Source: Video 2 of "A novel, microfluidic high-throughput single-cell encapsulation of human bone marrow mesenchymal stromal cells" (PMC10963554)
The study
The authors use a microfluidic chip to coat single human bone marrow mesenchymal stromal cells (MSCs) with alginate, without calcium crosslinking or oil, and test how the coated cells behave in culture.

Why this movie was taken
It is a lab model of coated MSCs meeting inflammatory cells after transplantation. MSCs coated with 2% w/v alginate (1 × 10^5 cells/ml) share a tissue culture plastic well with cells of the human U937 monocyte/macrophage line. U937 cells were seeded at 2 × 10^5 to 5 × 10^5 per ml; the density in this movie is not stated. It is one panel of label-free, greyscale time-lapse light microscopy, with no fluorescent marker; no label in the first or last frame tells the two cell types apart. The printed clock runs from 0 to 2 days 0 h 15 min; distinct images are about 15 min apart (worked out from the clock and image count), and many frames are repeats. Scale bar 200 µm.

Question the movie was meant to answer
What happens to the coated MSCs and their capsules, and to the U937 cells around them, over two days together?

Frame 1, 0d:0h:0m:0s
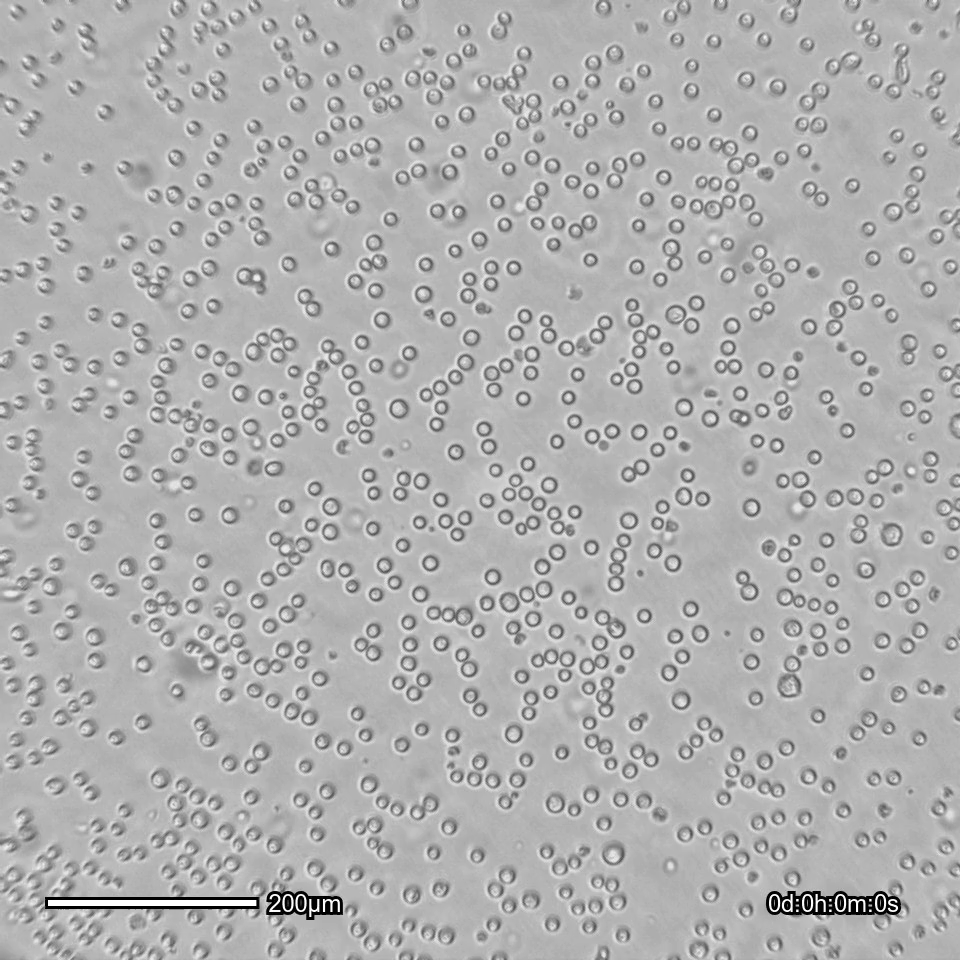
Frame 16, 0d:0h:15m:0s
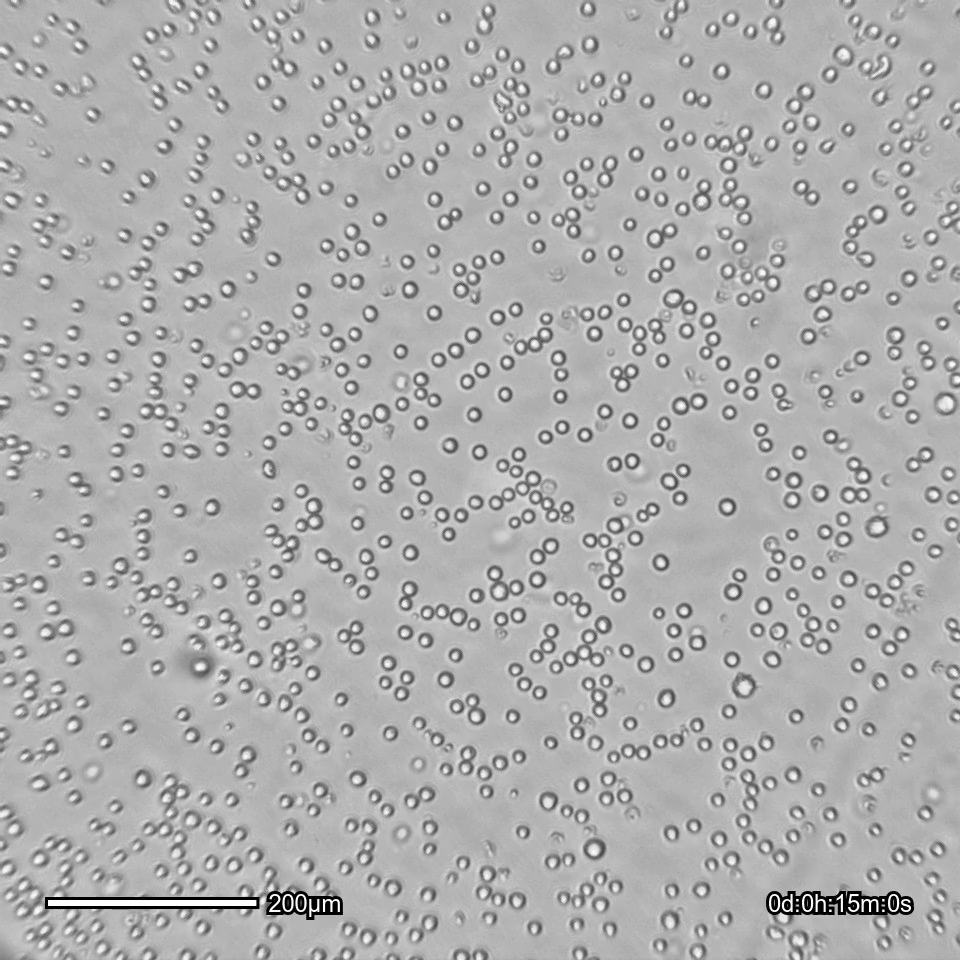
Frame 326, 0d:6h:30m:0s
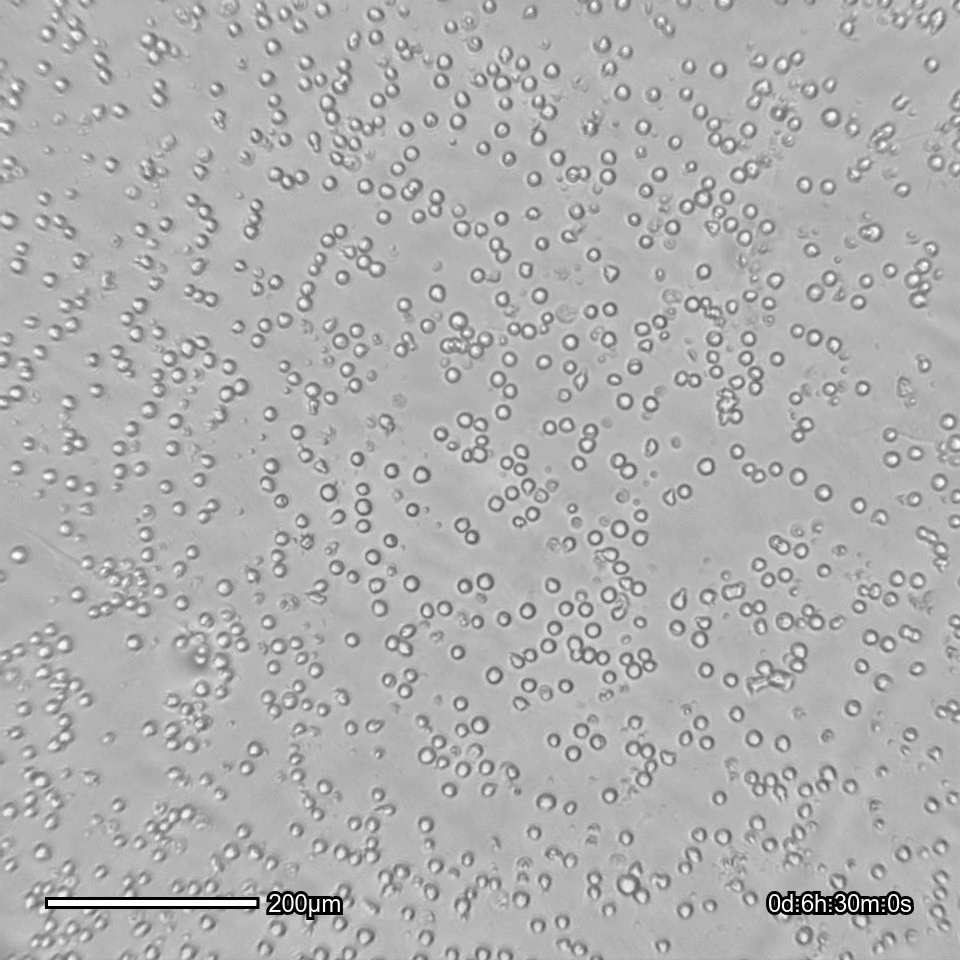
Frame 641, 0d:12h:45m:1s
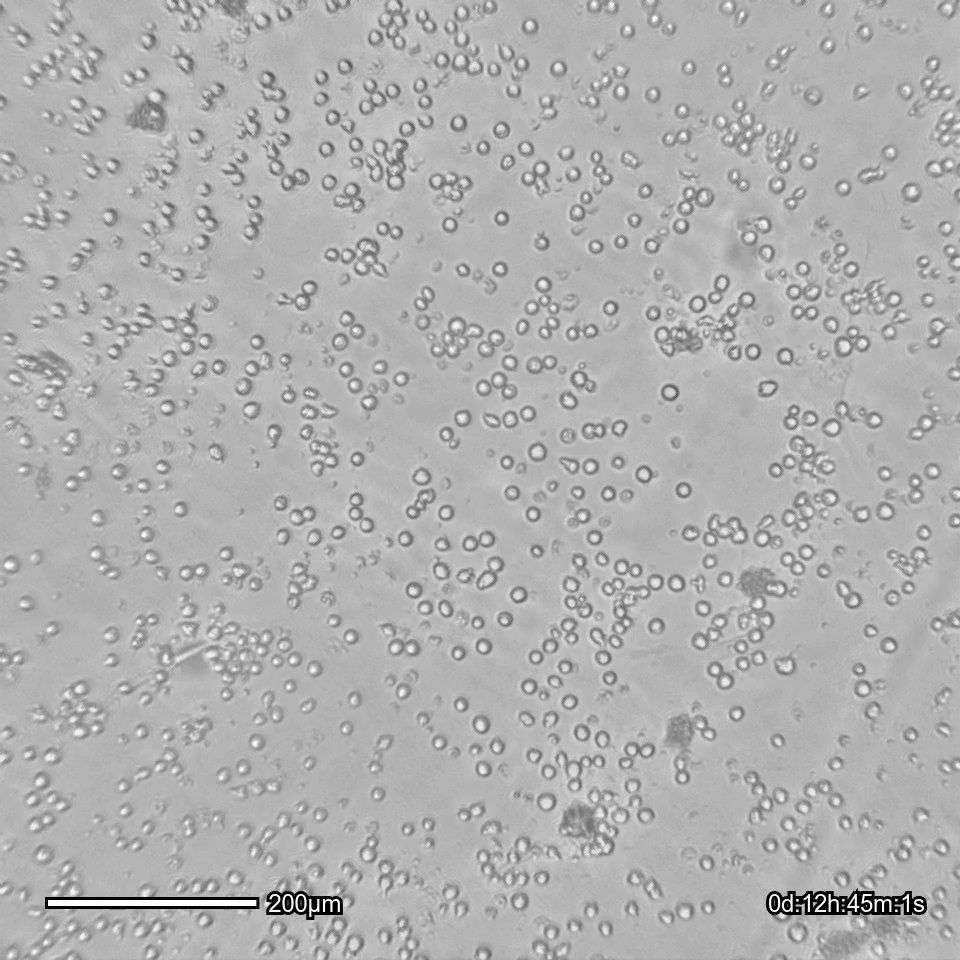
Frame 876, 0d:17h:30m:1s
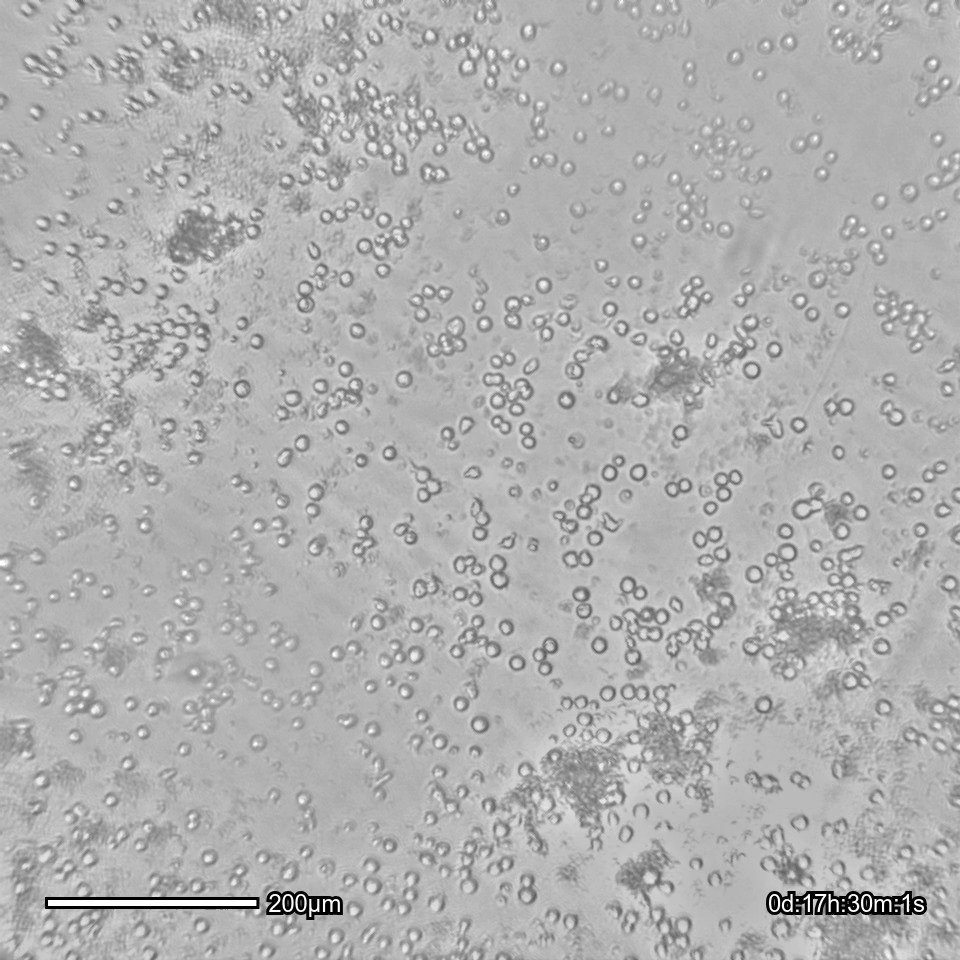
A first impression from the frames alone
A large candidate MSC stays near one site and collects small round cells for about seven hours, before any dark body is obvious. Seen: a large granular cell shifts about 40 µm in the first 15 min. A large cell, apparently the same one, then stays within a few tens of µm. At 2.75 h it has one small neighbour, by 4-5.5 h two or three, and by 6.5-8.25 h it sits in a compact knot of several cells. Some knot members are distorted or elongated at 6.5 and 9.5 h. Established: coated MSCs could present a sticky surface or secrete chemokines, and U937 cells can adhere and polarise. Inference: this may be the cleanest MSC-U937 contact in the movie because it precedes the obvious granular growth. Chance trapping, or a large U937 cell at the centre, is not excluded, and the cell is not tracked continuously between the sampled images.

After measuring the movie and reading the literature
Probable stem cell gathers immune cells, then flattens
One large rough-edged round cell (1 of 3 that large), probably a mesenchymal stromal cell, gathered about five small cells over seven hours and then apparently flattened as the knot broke up; without labels, chance crowding is not excluded, and knots elsewhere in the movie also break up often.

Limits first. No marker identifies any cell here, there is no U937-only or uncoated co-culture movie, and the story rests on one cell. Adhesion, attraction and the cause of the knot's break-up are untested.

The observation itself holds. Followed through every 15 min image, the large rough-edged cell is one cell from 0.25 to 9.25 h, with essentially no background drift after the first images. It is one of only 3 of 421 round cells above 11 µm radius. It creeps 58 µm in all; its early 42 µm jump is partly settling. Small cells touch it at 2, 3.75 and about 5.25 h, and about five form a knot by 7-8 h.

Is that more than crowding? Until 5 h, no: 27-29% of random positions do as well. Later its counts occur at only 6-8% of random positions, but 9-19% of all cells reach three neighbours at those times. Five of 77 tracked cells hold as many; none of 67 gained as many. The cell was picked for looking clustered. I put real retention at about one in two. Another large, smooth cell also gathers small cells, so nothing here is specific to MSCs.

The first reader stopped before the ending. At 9.25-10.25 h a round body in the knot grows rims and becomes a flat fan about 43 µm wide, while the small cells scatter. The surviving round cell has the companion's size, so the fan is probably the focal cell. The one other rough-edged cell of this size flattened at 1.0 h, and MSCs in Video 1 flatten similarly. This is the best evidence that the centre was an MSC. Death is a rival: another large cell became a static ghost at 2.0 h, though without an expanding rim, and the focal fan cannot be followed after 10.75 h. Nor does scattering prove release: knots elsewhere fell to one neighbour or none within an hour in 102 of 519 windows.

The paper reports U937 clusters around coated MSCs from 7-8 h and says the MSCs stay intact for 48 h (Fig. 6; graphical abstract). It does not mention earlier contact or flattening in the co-culture; one large cell, and probably a second, did flatten here. Whether either carried alginate cannot be seen. The nearest outside paper shows granulocytes swarming around some MSCs in mouse marrow (PMC3625565).

Verdict: observation confirmed; interpretation partly supported; a labelled repeat over many MSCs is needed before any claim about retention, release or delayed flattening.

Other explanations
1. Chance trapping by a large target in a crowded field, about 40%. For: ordinary until 5 h; 5 of 77 cells hold as many; 9-19% of all cells reach 3 or more when it does. Against: gain exceeds all 67 tracked cells; knot lasts hours (pair contacts elsewhere median 0.25 h, 95th percentile 2.4 h, shortened by link breaks).
2. General clumping, whatever the centre, about 35% (overlaps 1). For: the smooth size-matched cell, which does not spread by 11.75 h, gathers cells from about 3.25 h and sits by a debris cluster at 9-11 h (count 0-4 at 7.75-11.25 h, track lost 2.25-6.5 h). Against its full transfer: no dark debris visible in the focal knot.
3. The centre is a large U937 cell, about 15%. For: no marker. Against: rough edge, fan.
4. Death or lysis instead of flattening, about 15%. For: another large cell (radius 9.9 µm) turned within 15 min at 2.0 h into a pale ghost that stayed in place, and the focal fan fades after 10.5 h. Against: that ghost has no expanding rim, whereas the focal rim widens in a smooth arc over three images.
5. Flat MSC moving in under the knot, about 8%: none seen at the site before 9.5 h.
6. Swapping of large cells: rejected for 0.25-9.0 h by full-rate tracking; possible at 9.25-9.75 h.

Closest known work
PMC10963554 (source, opened): same experiment, reports U937 clustering around MSCs from 7-8 h. Left as new: a single-cell time course with earlier contacts, and an apparent flattening that conflicts with 'intact', in 1 cell (plus 1 cell that flattened at 1 h without contacts).
PMC3625565 (opened, passages; nearest outside paper): host granulocytes swarm around some single hMSCs in mouse marrow after LPS, differing between hMSCs, with some remaining intact. Same: myeloid cells collecting around individual MSCs. Differs: in vivo, neutrophils, about an hour, no coat, no flattening and dispersal.
PMC4845548 (opened, passages): U937-MSC direct contact raises CD14 more than conditioned medium; MSCs already spread, no time-lapse in what I read.
PMC6763726 (opened, passages): monocytes phagocytose complement-opsonised MSCs; different process.
PMC10070103 (abstract opening in search only): MSCs recruit monocytes through MCP1.

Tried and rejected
Drift and cell swapping as explanations for 0.25-9.0 h: rejected. The idea that dispersal by itself shows release on flattening: rejected by the base rate (102 of 519 windows). Automatic focal tracking failed, so positions were read by eye and checked against segmentation. Watershed merges the knot, so focal radii after 6 h are unreliable. The automatic count misses squashed cells. Tracking of the smooth size-matched cell was lost at 2.25-6.5 h and its averages are not used. Step statistics for all small cells mix still debris with moving cells and are not used. The later dark bodies were not pursued.

